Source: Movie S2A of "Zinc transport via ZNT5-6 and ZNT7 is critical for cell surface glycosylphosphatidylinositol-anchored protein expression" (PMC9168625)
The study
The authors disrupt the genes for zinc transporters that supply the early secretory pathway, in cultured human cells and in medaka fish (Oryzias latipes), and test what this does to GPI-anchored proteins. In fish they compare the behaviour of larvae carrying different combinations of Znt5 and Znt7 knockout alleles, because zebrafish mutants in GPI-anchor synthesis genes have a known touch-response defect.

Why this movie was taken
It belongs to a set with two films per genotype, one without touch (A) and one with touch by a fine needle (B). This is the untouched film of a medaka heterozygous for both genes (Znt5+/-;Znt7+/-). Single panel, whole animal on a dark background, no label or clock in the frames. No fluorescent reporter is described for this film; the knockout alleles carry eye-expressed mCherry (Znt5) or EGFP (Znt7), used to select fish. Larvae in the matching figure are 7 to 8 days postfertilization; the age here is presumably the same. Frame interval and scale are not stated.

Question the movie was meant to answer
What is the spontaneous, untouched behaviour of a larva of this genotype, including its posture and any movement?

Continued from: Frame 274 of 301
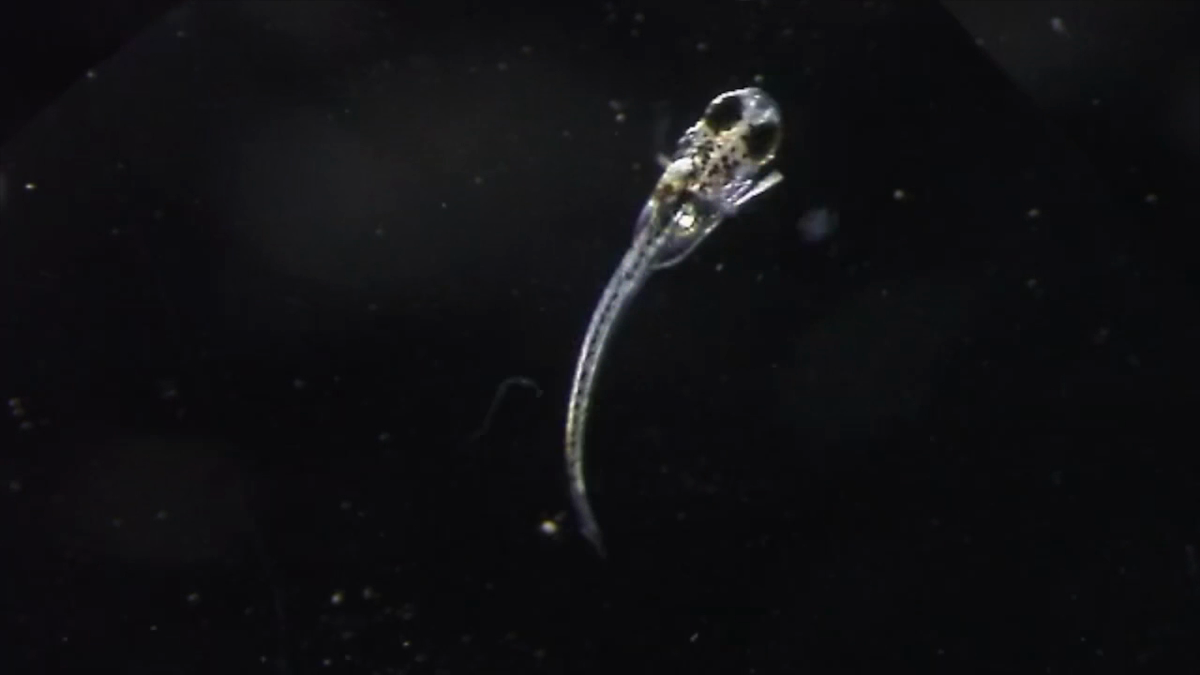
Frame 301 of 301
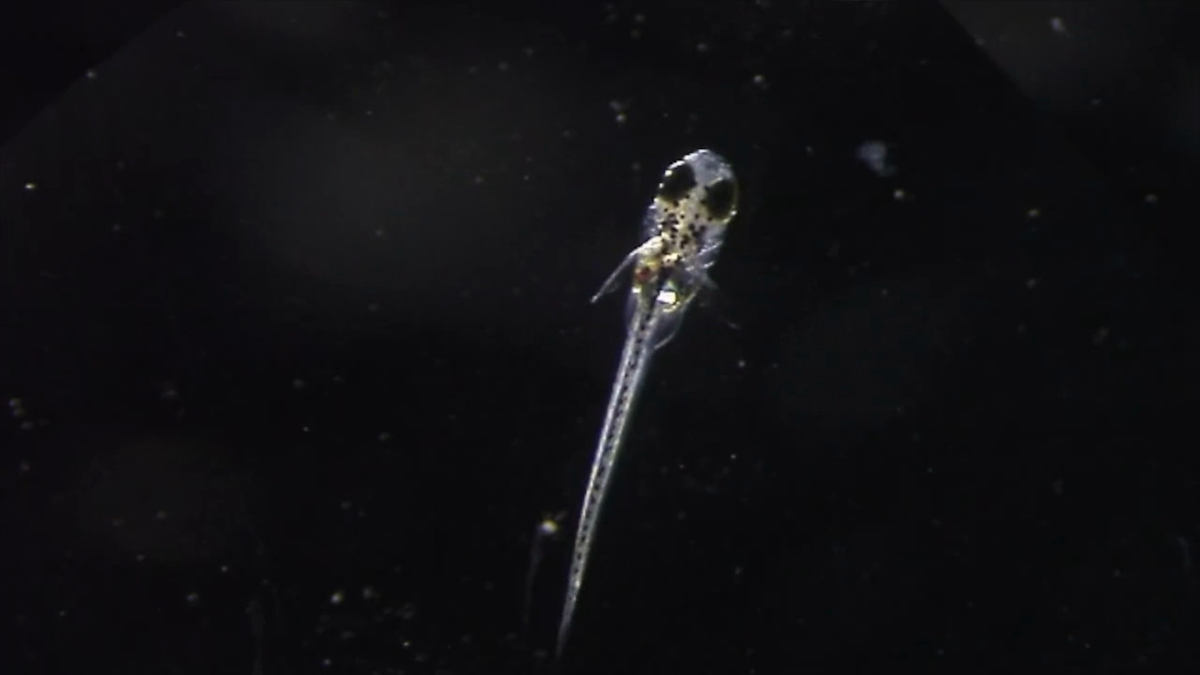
The larva has ended this burst of trunk-driven swimming and settled into a slow, fin-controlled phase. Its right-curved trunk straightens early and stays nearly straight, so trunk motor output has probably fallen on both sides. The left pectoral fin swings out from the body as the right folds back, then sweeps gradually toward the tail while the right faintly reopens. Fin motor neurons are therefore probably still driving abductor and adductor muscles independently of strong trunk contractions.

The body slips backward by roughly an eighth of its length, mostly early, and the head veers about 20 degrees left. Fin braking could explain this, as zebrafish larvae use these fins for braking and backing [PMC3281131], but the flake and fibre are also shifting, so residual flow may contribute.

Both eyes and the dorsal melanophores stay uppermost. Over the film, this double heterozygote kept or recovered upright posture, used both fins and bent strongly to each side. No needle or contact was visible at any point, so its activity was probably spontaneous, though unseen vibration or light cues cannot be excluded. Touch response remains untested.

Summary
Zinc supplied to the early secretory pathway by ZNT5-ZNT6 and ZNT7 supports enzymes that build GPI anchors. In zebrafish, losing these anchors lowers sodium channels at the surface of touch-sensing neurons. This film shows only motor output: fin motor neurons move the pectoral fins, and spinal circuits probably alternate left and right trunk contractions, while balance reflexes help keep the back upward.

The larva stayed straight and in place from frames 1 to 82, then moved its fins late in that interval. By frame 98 it bent right, and by 110 it bent left and advanced. A deep left fold followed at 118, then turns to both sides, with a probable roll and deep bend around 158. A bend travelled tailward at 162-174, and the larva left the field by 178. It paused just outside with only its tail tip showing (182-194), turned back by 198, and crossed the field in two strong strokes (206-210). It alternated bursts with slow fin-spread phases through 274 and ended nearly straight at 301.

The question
The movie largely answers the question for this one fish. Untouched, the double heterozygote holds a straight, back-up posture (frames 1-82), moves its fins (by 82) and starts swimming (98-110). Later it bends strongly to both sides (118, 158), passes bends tailward (162-174), swims across the field (198-234) and returns to a slow, upright state (301). Neither immobility nor a lasting postural defect is evident. In the companion untouched films, the wild-type and Znt5+/-;Znt7-/- larvae also swim, whereas the Znt5-/-;Znt7+/- larva lies still on its side.

No needle is seen at any time, so the activity is probably spontaneous. An unseen vibration or light cue cannot be excluded, especially for the deep fold at 118. One fish, without a stated time scale, cannot establish what is typical of this genotype, and a new image comes only every fourth frame, so whole strokes are missed. Touch response is untested.

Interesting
1. The pectoral fins moved while the trunk stayed nearly straight (frames 82, 234-246, 301), and their pairing with trunk bends varied (94-98, 130-134, 174). Fin motor neurons can probably be driven separately from strong trunk output, for hovering, braking or steering. I am fairly sure of the movements, less of their function. High-speed filming with fin and trunk motor neuron recordings would test this.

2. Very deep bends occurred without visible contact (118, 158, 222, 270). They could be large spontaneous turns or reticulospinal startles to vibration or moving water. The bends are clear but their trigger is uncertain. Filming in a vibration-isolated dish, with and without Mauthner cell ablation, would help separate these.

3. The larva probably rolled during vigorous bends and then recovered (158-162, 270-274), suggesting working vestibular or visual righting. I am moderately sure, because blur hides the head. A side-view camera, in light and darkness, could measure roll and recovery across genotypes; otolith disruption would test the inner ear's role.

